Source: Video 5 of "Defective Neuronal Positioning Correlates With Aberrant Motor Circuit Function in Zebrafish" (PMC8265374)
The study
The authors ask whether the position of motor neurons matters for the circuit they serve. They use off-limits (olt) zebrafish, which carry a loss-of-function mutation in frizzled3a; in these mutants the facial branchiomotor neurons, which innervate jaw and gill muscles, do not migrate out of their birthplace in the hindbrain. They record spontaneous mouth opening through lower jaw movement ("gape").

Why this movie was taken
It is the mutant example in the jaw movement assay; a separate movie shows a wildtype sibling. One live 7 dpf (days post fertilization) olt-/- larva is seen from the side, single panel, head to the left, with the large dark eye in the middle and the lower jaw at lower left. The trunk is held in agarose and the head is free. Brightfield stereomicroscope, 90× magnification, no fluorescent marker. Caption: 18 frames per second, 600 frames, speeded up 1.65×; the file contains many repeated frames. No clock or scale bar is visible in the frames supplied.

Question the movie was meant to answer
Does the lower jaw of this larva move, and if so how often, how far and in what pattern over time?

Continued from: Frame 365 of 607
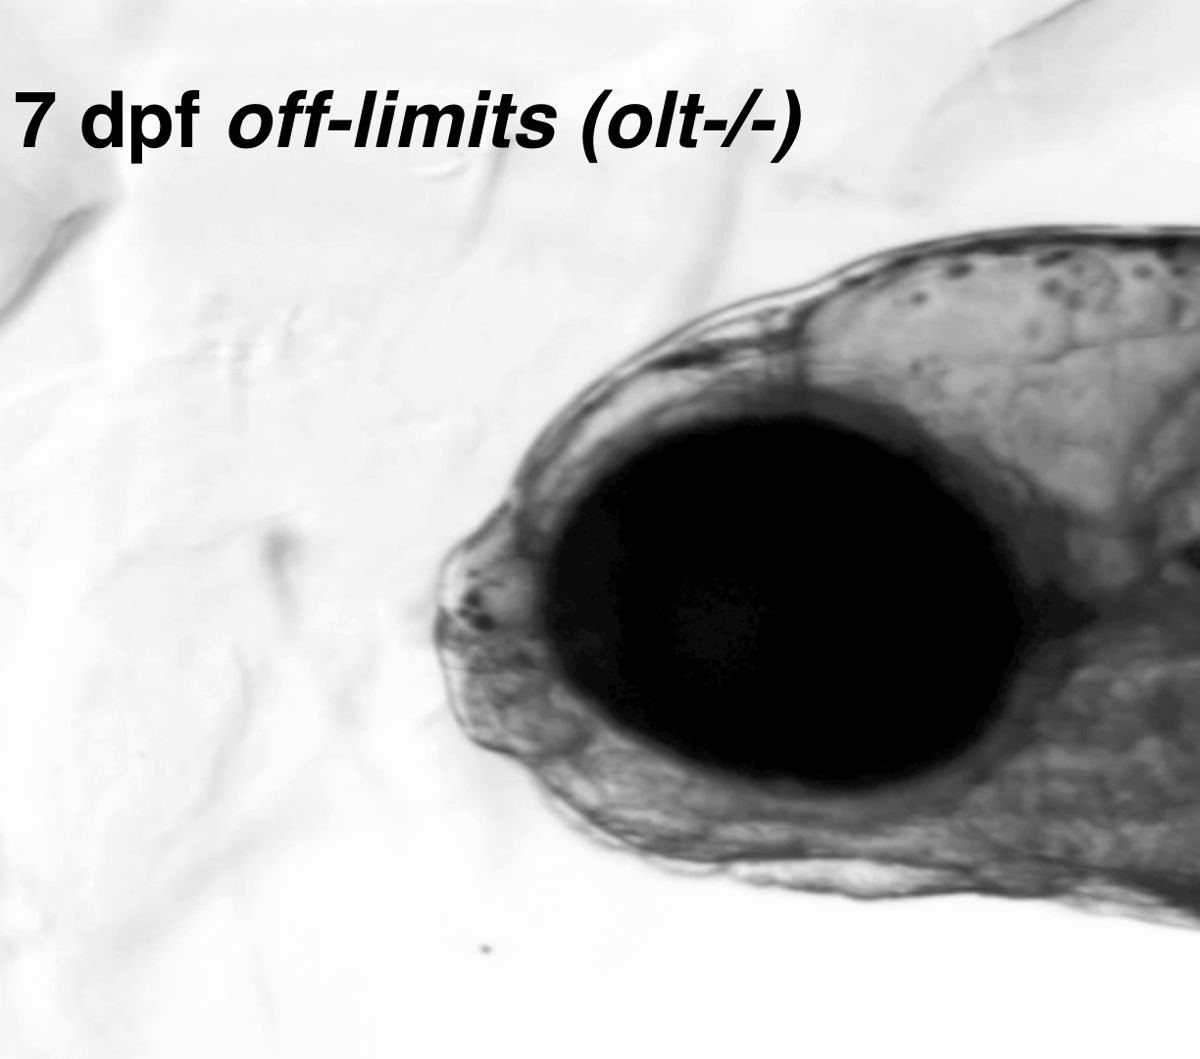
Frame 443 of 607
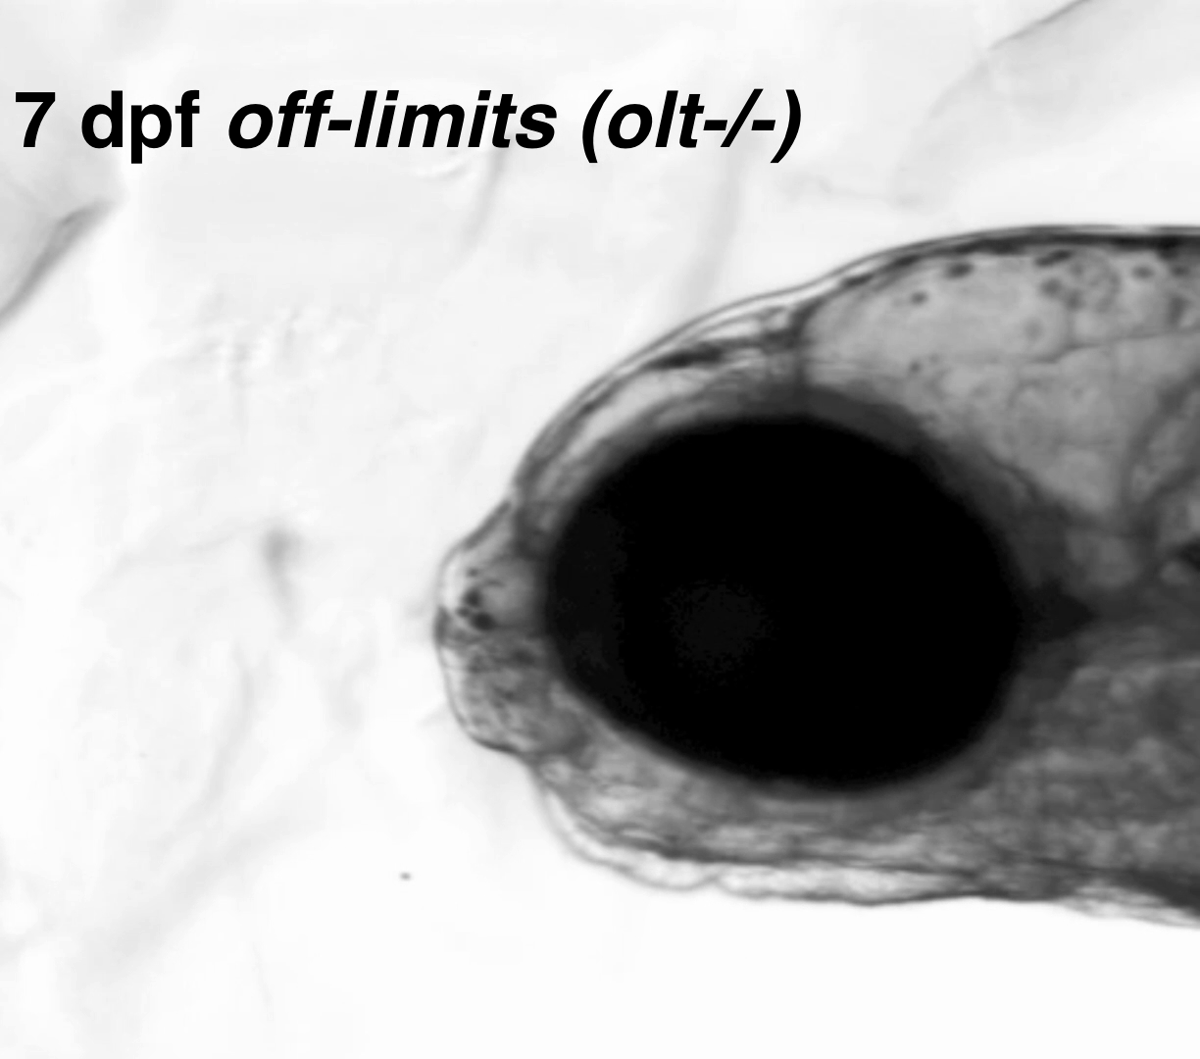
The larva returns its hyoid floor to rest after the second gape, then makes another brief stroke with no open mouth seen. The floor stays lifted for two exposures, then refills into its low, rounded bulge within about a second of the closure. After about 1.3 seconds of rest it lifts again in one step, by about 5% of the eye's length, and recovers over roughly a second. The eye stays still.

This second stroke has nearly the shape and size seen as the jaw shut at frame 365, and the speck again jumps forward and up. It is therefore probably the closing lift of a gape that fell between exposures, though a hyoid stroke with the mouth shut also fits. The protractor hyoideus and hyohyoideus could produce the lift; the misplaced facial neurons' share remains unclear.

The speck makes a similar jump again just before the current frame. The floor is near rest then, but the jaw sits a trace lower than usual, much as it did after the first gape. Another opening probably passed unseen, so the gapes caught may undercount mouth opening.

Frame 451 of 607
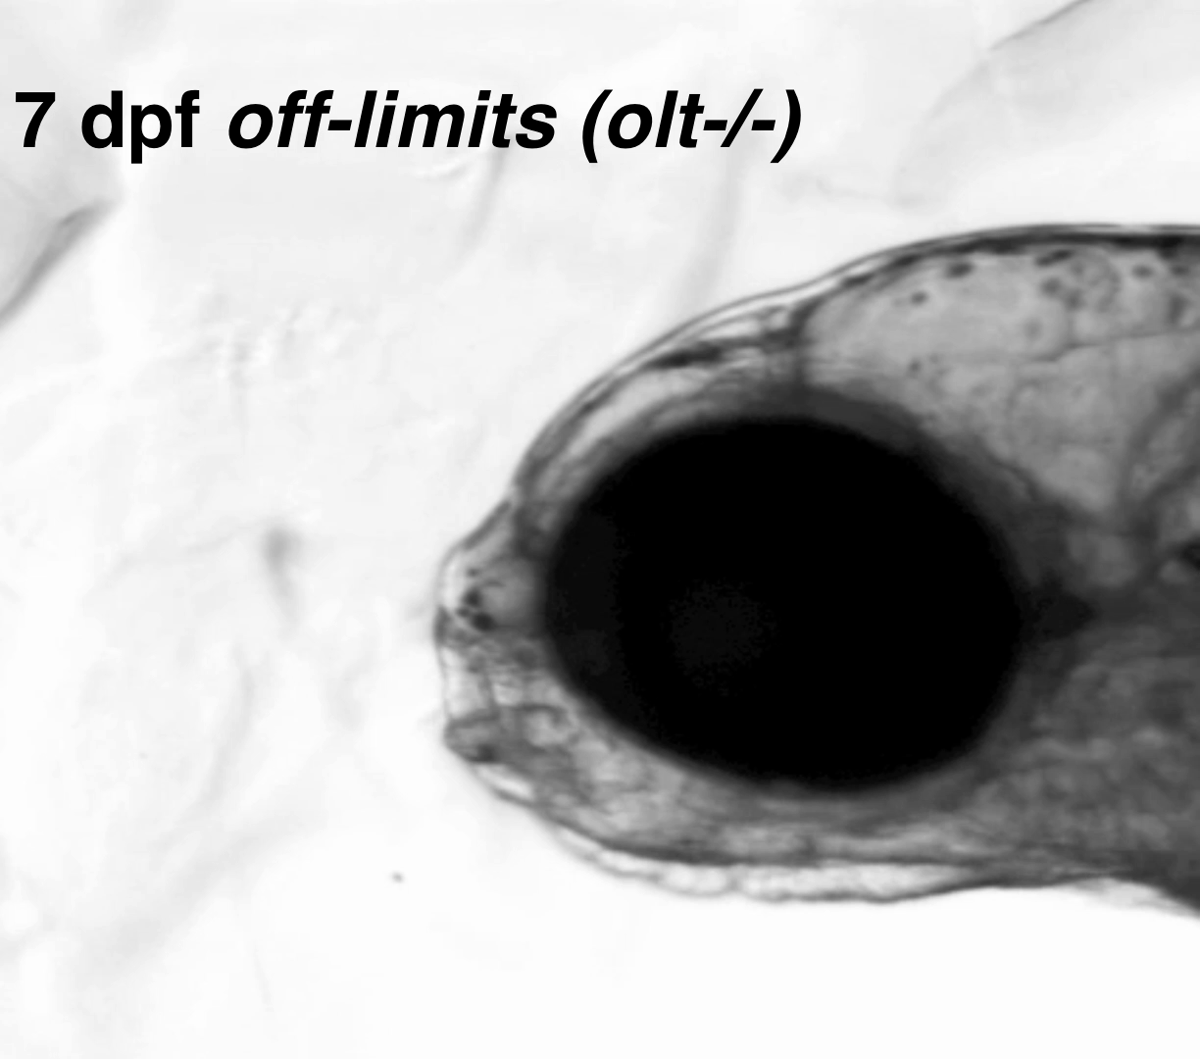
The larva gapes fully for the third time. Its mouth is still shut in the exposure just before, then the jaw is fully dropped in the next, no more than about a third of a second later. The jaw tip swings down and back, stretching the pale tissue below the snout, while the eye and snout stay still. The drop matches the second gape, about 6% of the eye's length. Jaw and hyoid change together: the notch between jaw and resting throat bulge smooths out, yet the front of the floor does not sink. This fits mainly pull by the protractor hyoideus, so the misplaced facial neurons may contribute, but trigeminal and hypobranchial output could also account for it.

The open posture is seen in a single exposure, shown repeatedly, so no hold can be read from it. The speck only drifts as the mouth opens, giving no sign of suction at that distance.

This gape follows the second by about 5 seconds, against 12 to 13 between the first two, so full gapes are caught sporadically, though missed ones could fill those gaps.

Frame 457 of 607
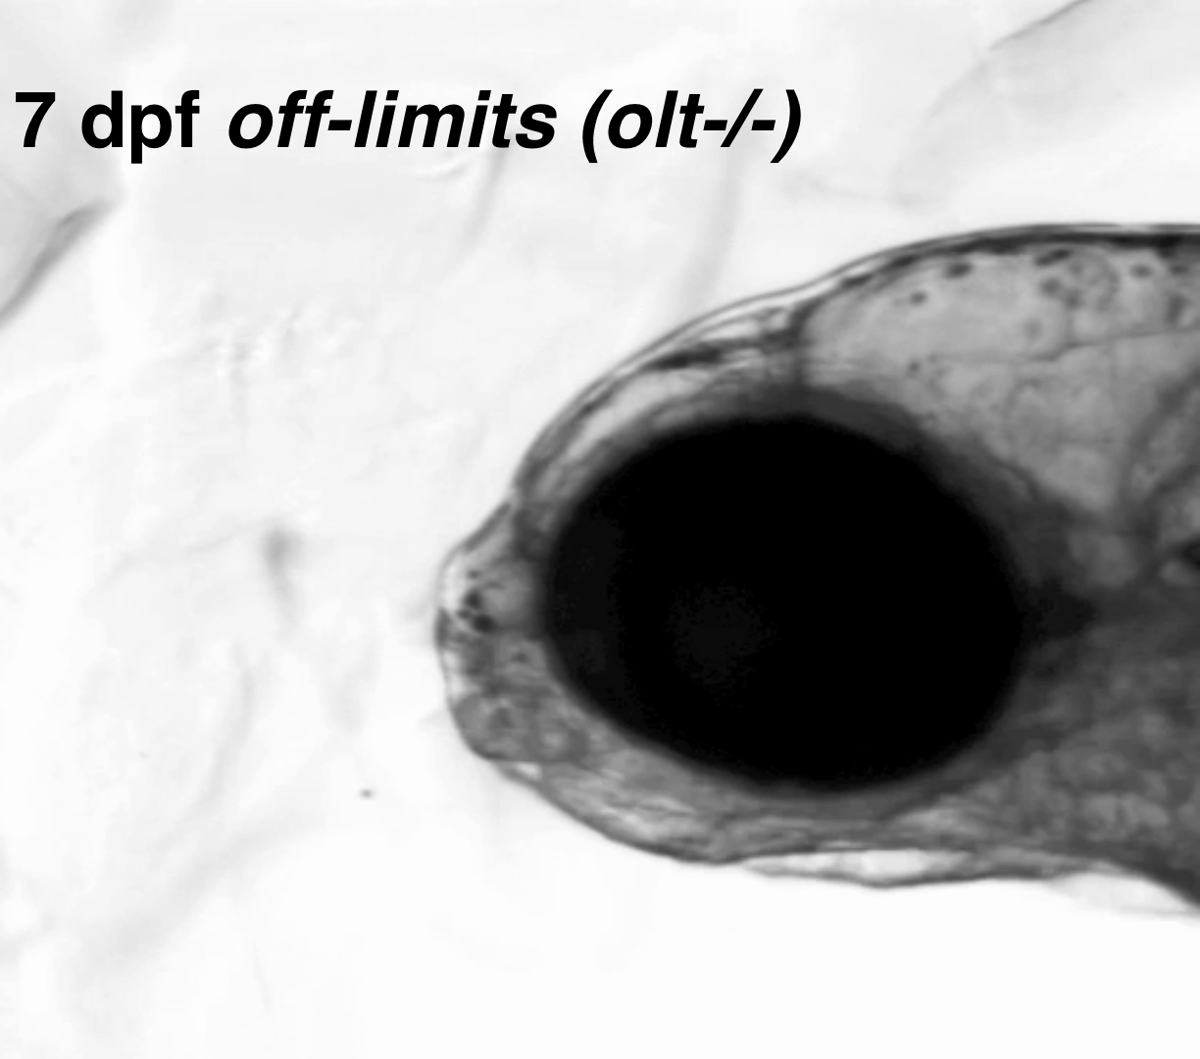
The larva is closing its mouth but is still about half open, and its hyoid floor has already lifted. In one step of about a third of a second the jaw rises through about half of its excursion, leaving a narrower pale slot below the snout, while the eye and snout stay still. The trigeminal-driven adductors probably pull the jaw up, with elastic recoil helping.

The throat floor meanwhile rises by about 6% of the eye's length, to the highest level since the strokes near the start, and its outline becomes a smooth slope from jaw to throat. The lift therefore begins before the jaw has shut. This order suggests that the hyoid elevators contract during closing rather than the floor being pushed up afterwards. The protractor hyoideus and hyohyoideus are likely movers, so the misplaced facial neurons may be firing here, though trigeminal fibres could contribute. A lift of similar size accompanied the second closure, which suggests a recurring coordination of jaw and hyoid muscles. The speck again jumps forward and up, so water moves as the floor rises.

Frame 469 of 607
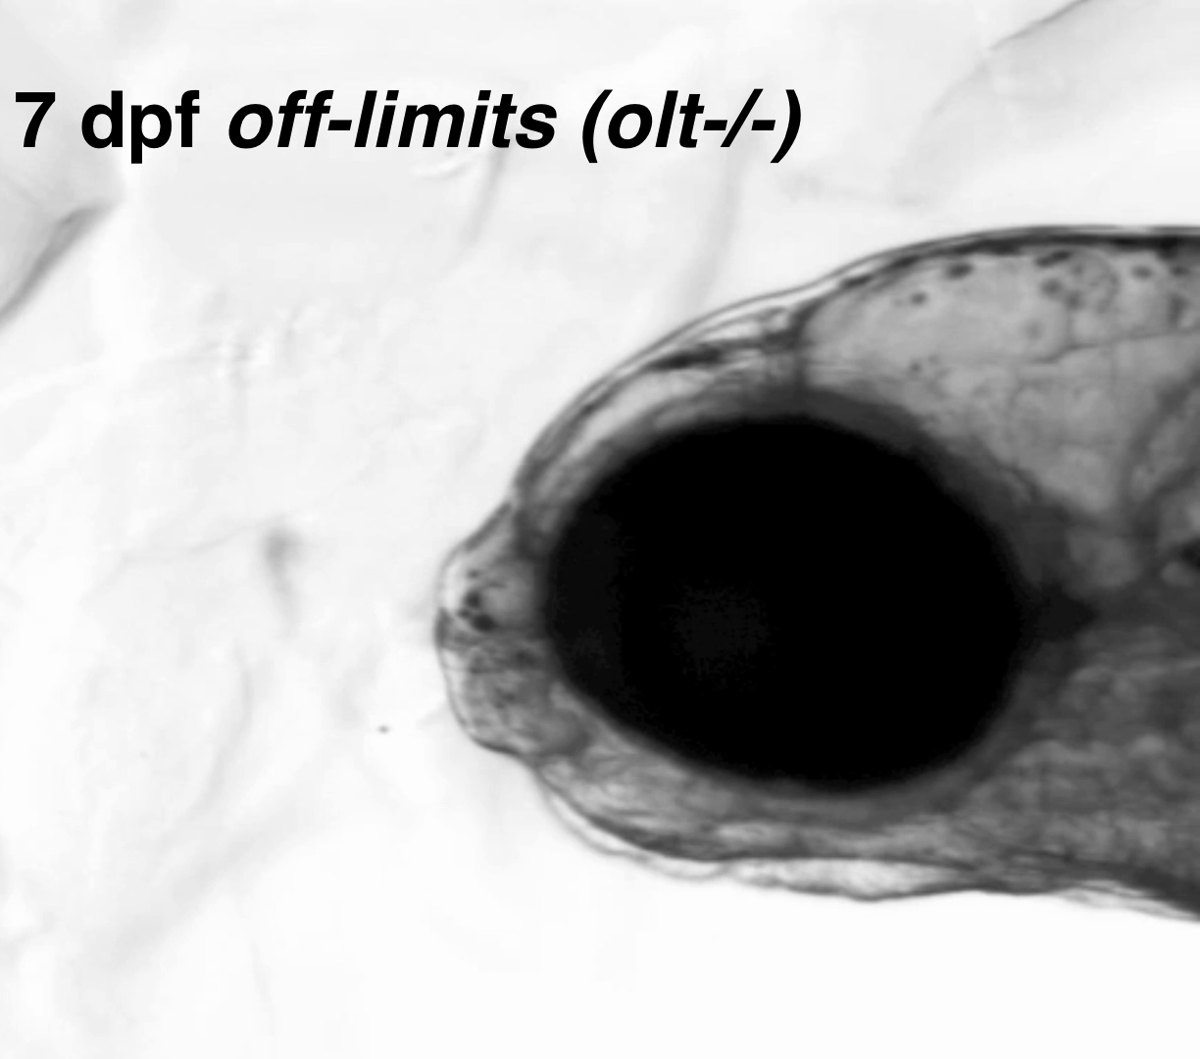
The larva finishes closing its mouth and begins to lower its hyoid floor. From the half-open posture, the jaw reaches the snout within the next exposure, about a third of a second later. At the same step the floor starts to sink, and by the current frame it has come down by about 2% of the eye's length, with its front edge beginning to fill out behind the jaw. It is still well above its resting level. The eye and snout stay still.

Gradual sinking fits relaxation of the protractor hyoideus and hyohyoideus with elastic return; active sternohyoideus pull could add to it. If relaxation is the cause, the misplaced facial neurons may be falling silent here, but the movement does not prove it.

The speck moves up and slightly tailward, closer to the mouth, as the jaw shuts, then nearly stops. Expansion of the mouth cavity by the sinking floor could draw water that way while the mouth is still partly open, though flow left over from the preceding lift would look similar.

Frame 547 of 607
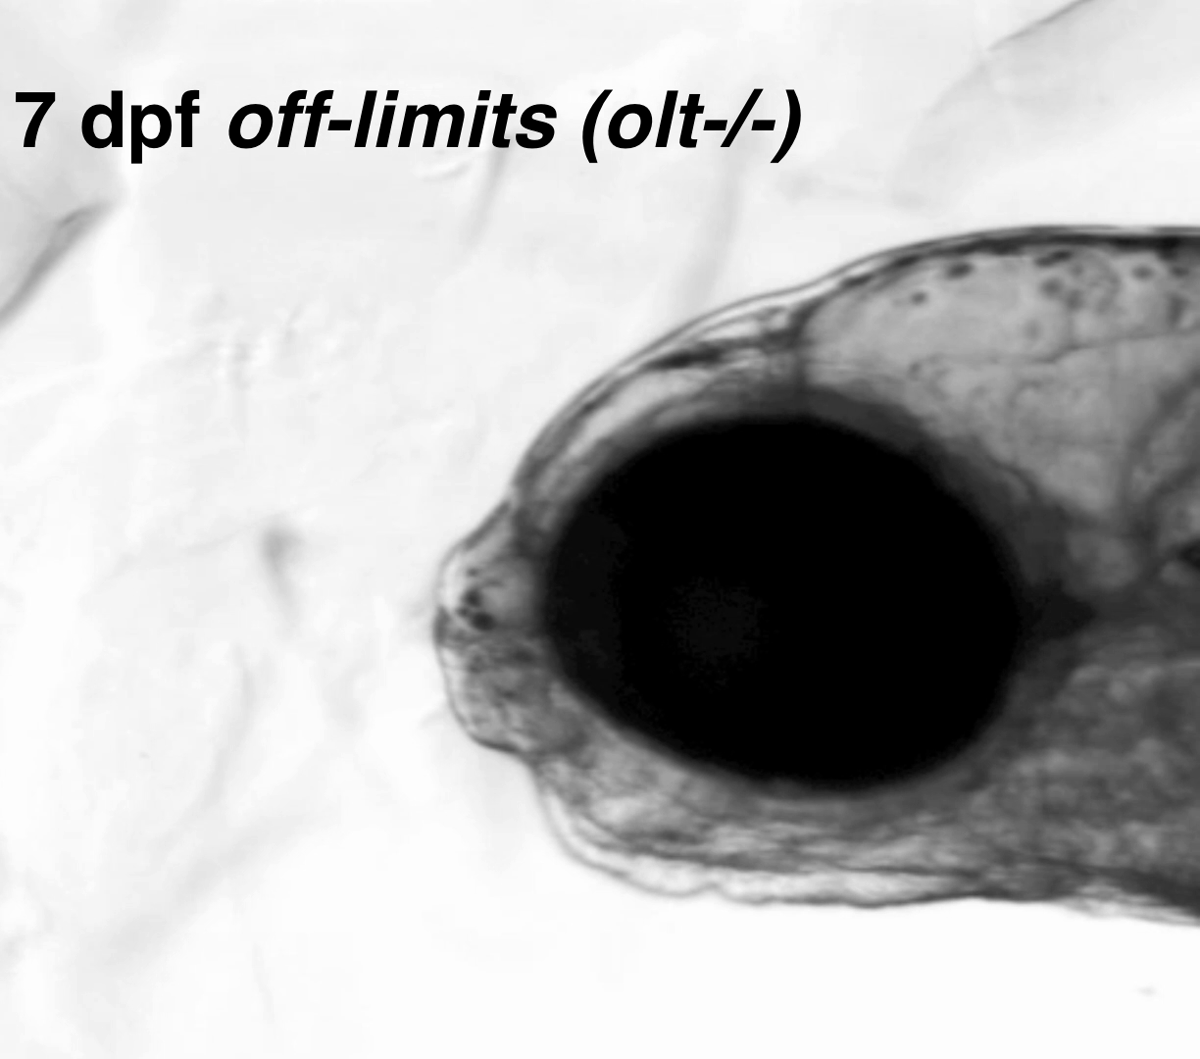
The larva finishes recovering from its third gape, rests, and makes one more hyoid stroke with no open mouth seen. Most of the floor's refilling happens in a single step of about a third of a second, when the jaw also sits a trace lower and the speck beside the mouth vanishes. The larva may have taken the speck in during a gape too brief to be caught, or the current may have swept it out of focus. The floor then stays low and rounded for about two and a half seconds.

It next lifts over two exposures by some 5% of the eye's length, thinning the pale strip beneath, and sinks back over about 0.7 seconds. The eye and snout stay still, so the head is not tilting. The shape closely matches the one seen late in recovery from the third gape, so it may be the closing lift of an unsampled gape, although a hyoid stroke without jaw opening also fits. Shortening of the protractor hyoideus and hyohyoideus would raise the floor this way, so the misplaced facial neurons may take part, but their share stays open.

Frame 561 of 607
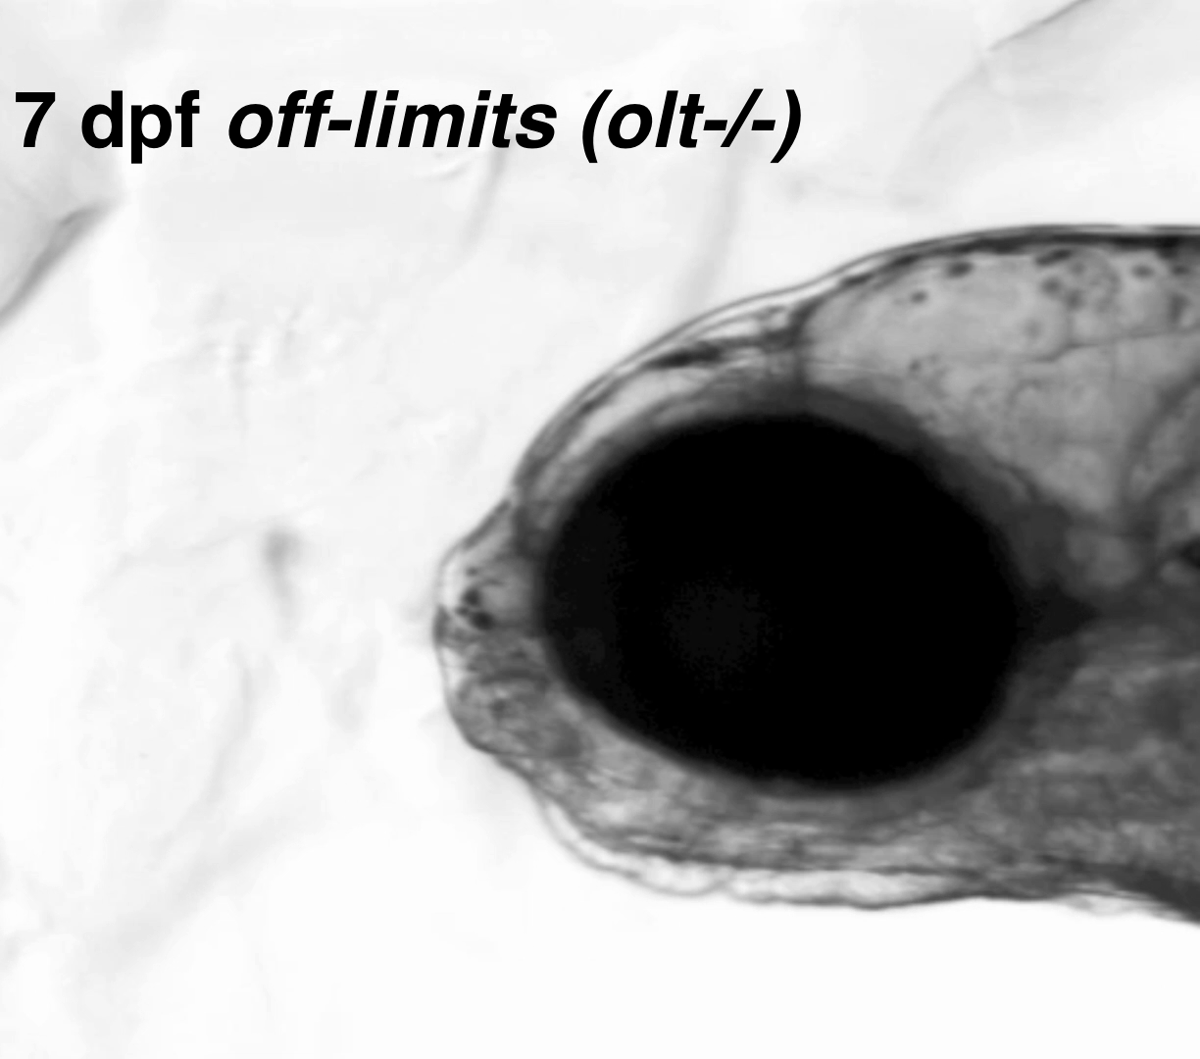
The larva gapes fully for the fourth time and has closed its mouth most of the way by the current frame. After a rest the jaw is fully dropped in one exposure, its underside lower by about 6% of the eye's length as in the earlier gapes, and the pale tissue below the snout is stretched. In the next exposure, about a third of a second later, it has returned through about three quarters of that distance, leaving a narrow slot. The eye and snout stay still. The front of the throat floor again hardly sinks, so protractor hyoideus pull remains the likelier opener, and adductors with elastic recoil the likelier closers.

This closure lacks the strong hyoid lift that accompanied the second and third: the floor stays close to its low resting level. Jaw closing and hyoid lifting are therefore separable, as after the first gape, or the lift was over before this exposure.

The gape comes about 6 seconds after the third but little more than a second after the last hyoid stroke. If that stroke was also part of a gape, short pairs may occur. The misplaced facial neurons' share remains unresolved.

